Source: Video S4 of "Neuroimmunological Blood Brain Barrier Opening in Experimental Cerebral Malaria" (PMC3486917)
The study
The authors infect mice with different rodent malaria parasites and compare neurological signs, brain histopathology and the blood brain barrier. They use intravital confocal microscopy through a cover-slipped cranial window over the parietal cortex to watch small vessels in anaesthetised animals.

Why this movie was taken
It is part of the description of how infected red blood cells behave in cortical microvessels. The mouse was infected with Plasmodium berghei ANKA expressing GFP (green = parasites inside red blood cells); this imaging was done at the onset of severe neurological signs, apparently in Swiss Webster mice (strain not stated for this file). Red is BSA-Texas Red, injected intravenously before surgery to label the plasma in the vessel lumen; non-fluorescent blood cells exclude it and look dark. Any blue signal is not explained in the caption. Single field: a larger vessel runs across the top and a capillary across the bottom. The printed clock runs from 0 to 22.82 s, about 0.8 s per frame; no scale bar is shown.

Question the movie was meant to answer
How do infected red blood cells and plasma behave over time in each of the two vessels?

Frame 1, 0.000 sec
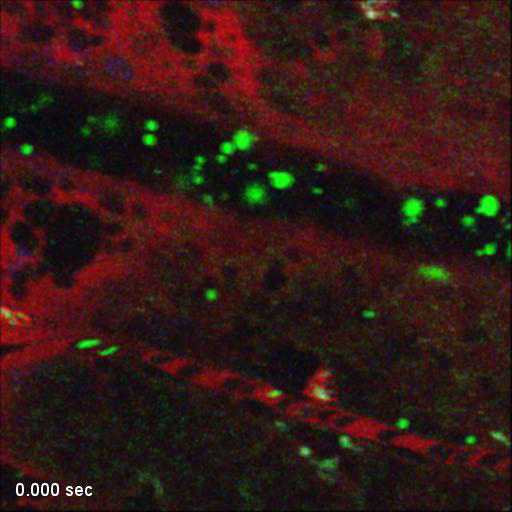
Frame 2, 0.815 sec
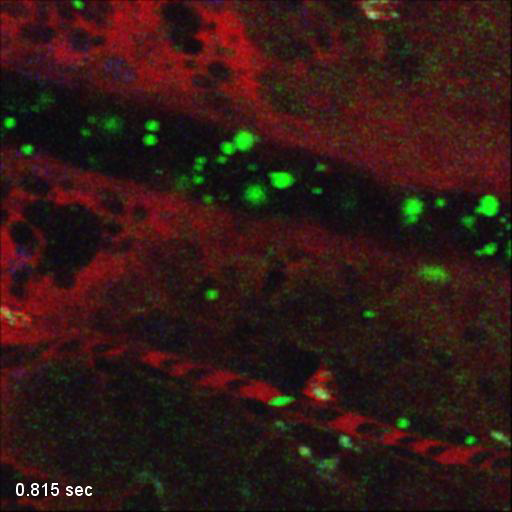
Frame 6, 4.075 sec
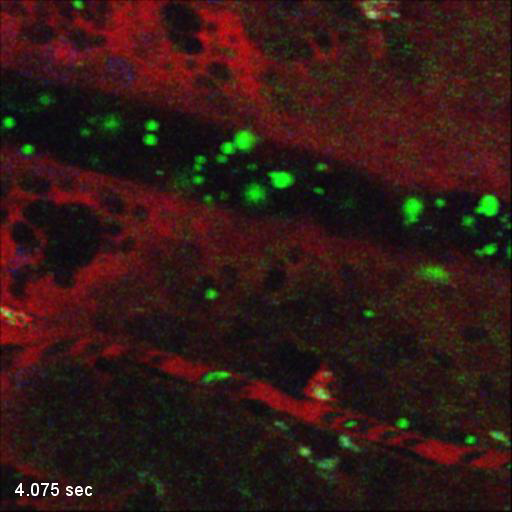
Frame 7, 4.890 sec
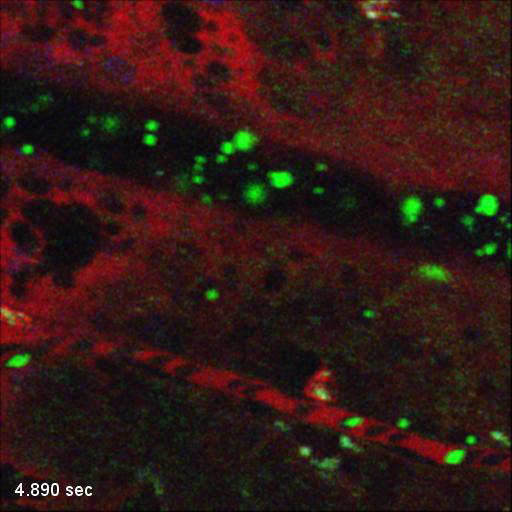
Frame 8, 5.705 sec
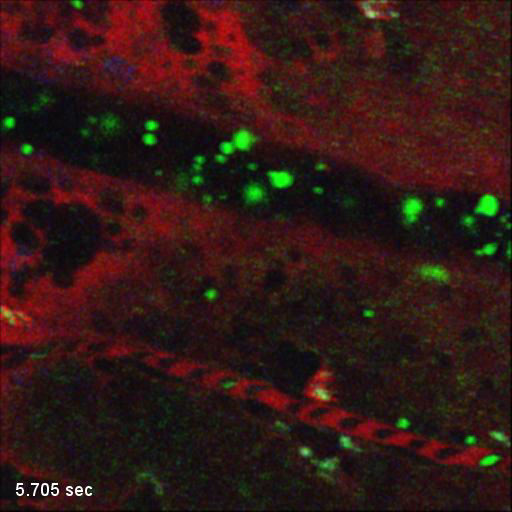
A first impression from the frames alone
The common slant of moving cells may reveal flow direction: toward the bend. Seen: passing infected and uninfected cells tend to be sheared the same way, with their upper edge displaced away from the bend and their lower edge toward it. Examples are the infected cells at 0.815, 1.630, 8.965 and 15.485 s. The fixed infected cells beside them stay round. Established: in a raster scan, lower lines are recorded later, so a moving cell is sheared in its direction of travel. Inference: if the slow scan ran from top to bottom, the stream travels toward the bend. A shear close to one cell height per cell height would mean travel of roughly a field width or more per frame, if scanning fills most of the 0.815 s interval. That would explain why no cell is convincingly seen twice. The notes left direction open because they relied on matching cells between frames. A constant shear sign would also argue against flow reversal. The speed is a rough estimate by eye.

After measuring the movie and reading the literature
Scan-skewed cells suggest flow toward the bend
Because the microscope draws each picture line by line from the top, infected cells moving in this one brain capillary come out slanted (57 of 58 the same way), which suggests that they run leftward toward and around the bend, though the original scan settings could not be checked.

The deciding test is missing: the scan settings of this movie are not available, and no line scan exists. What follows rests on sister movies.

In a mouse with cerebral malaria, a blocked vessel full of stationary infected red cells lies above a capillary that still flows. The movie is too slow to follow a capillary cell securely from frame to frame, so flow direction was open. The first reader proposed that the common slant of passing cells gives it away.

The slant is real. Passing infected cells are skewed the same way in 57 of 58 detections; fixed cells nearby are not. Some of the visible lean is ordinary geometry, because a cell lying square across a sloping tube already leans. The count above is measured relative to the vessel and removes that. For uninfected cells the excess over geometry is clear only in the right half of the capillary.

Slant gives direction only if the scan direction is known. In Video S3 the paper draws rightward flow and slow cells can be tracked that way: 25 of 27 fast detections skew the opposite way to S4, and 31 slow ones show no net skew. In Video S2 cells move leftward and the streaks in three fast frames lean as in S4. In Video S6 two of three flow changes show the old state above and the new below; the third is unclear. Together these say that images are written from top to bottom and that cells in S4 run leftward, toward and around the bend. Vertical jitter within S4 agrees weakly, horizontal jitter does not decide. I put the direction at about 84%. A flipped image or truly tilted cells remain possible; the latter I did not manage to simulate.

The speed is weaker still. Cell skew suggests 0.07-0.09 mm/s with a scale bar read by eye and an inferred line time. The lack of any frame-to-frame match within 400 pixels fits that, but the edges of dark cells suggest less, and a few size-matched pairs point either way.

The paper already says that slow scanning distorts moving cells, and the physics is established for line scans (PMC6610068). What I did not find there is the direction or speed of this capillary, described only as normal flow. Slow flow in larger surface vessels is known in this disease (PMC3688552). Slow perfusion beside a blockage is a possibility from one capillary with no control; its cause is untested.

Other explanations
A. Pure vessel geometry (cells square to a sloping tube). Explains about -0.3 of the slant and perhaps most of the dark-cell lean in the left two windows, but gives zero along/across correlation and narrow cells (aspect 0.67) against -0.45 and 1.6 measured. About 3% as sole cause of the infected-cell slant.
B. True asymmetric (slipper) cells with a fixed tilt. Untested in S4: there is no second scan direction and the simulation did not reach this shape. Against: in S3 the tilt is absent in slow cells and opposite under opposite flow, though that is another capillary and another vessel slope. For: plasma edges show less shear than the cells. About 9% as main cause; may contribute.
C. Shear, but a flipped or bottom-up image, so that flow runs away from the bend. Against: S2, S3, two of three S6 transitions, the matching Fig 4A orientation and the weak S4 jitter test. For: no metadata, S6 frame 14, one short rightward size match. About 5%.
D. Alternating flow. The sign does not reverse in the 27 frames with cells apart from one detection in frame 23; brief reversals between samples are untested. About 1%.
E. Much faster flow, as in S3. Would give streaks with correlation near 0.9 in size; not seen. About 3%, overlapping with B.

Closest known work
Nearest opened: PMC6610068 (passages read). Same: scan velocity and direction relative to flow change apparent red-cell size and speed. Differs: line scans along the vessel, not transverse skew in a published frame movie. 
PMC3486917 (source, passages read): states scan distortion as a sign of velocity; does not give direction or speed in S4. 
PMC3688552 (passages read): reduced flow velocity and wall shear stress in pial arterioles and venules (19-65 um) in experimental cerebral malaria; not a cortical capillary beside a blocked vessel. 
Seen as abstracts only: PMC9022085, PMC3383695, PMC1955438 (line-scan velocimetry), PMC3074458 (RBC velocity through a cranial window). 
Left as new: only the application, the likely direction and a rough speed for this one capillary.

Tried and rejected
Frame-to-frame matching for direction: nothing above unrelated pairs. Size matching of the largest cells: 8 of 10 have candidates in a neighbouring frame, in both directions, none secure; the two largest have none. Plasma-edge shear as a speedometer: first version used a poor centreline; the corrected one still disagrees with cell moments. Noise correlation for the fast-scan axis: rows and columns alike. Slowing of large infected cells: no clear difference. S6 frame 14 as a third transition: not clear by row. Simulation stopped on a code error before long and slipper shapes and was not rerun. First jitter run failed, rerun in a check. Some of the 27 S3 'fast' detections are pieces or later frames of slow cells (e.g. frame 109), and S3 before frame 50 was not measured because the stage shifted.

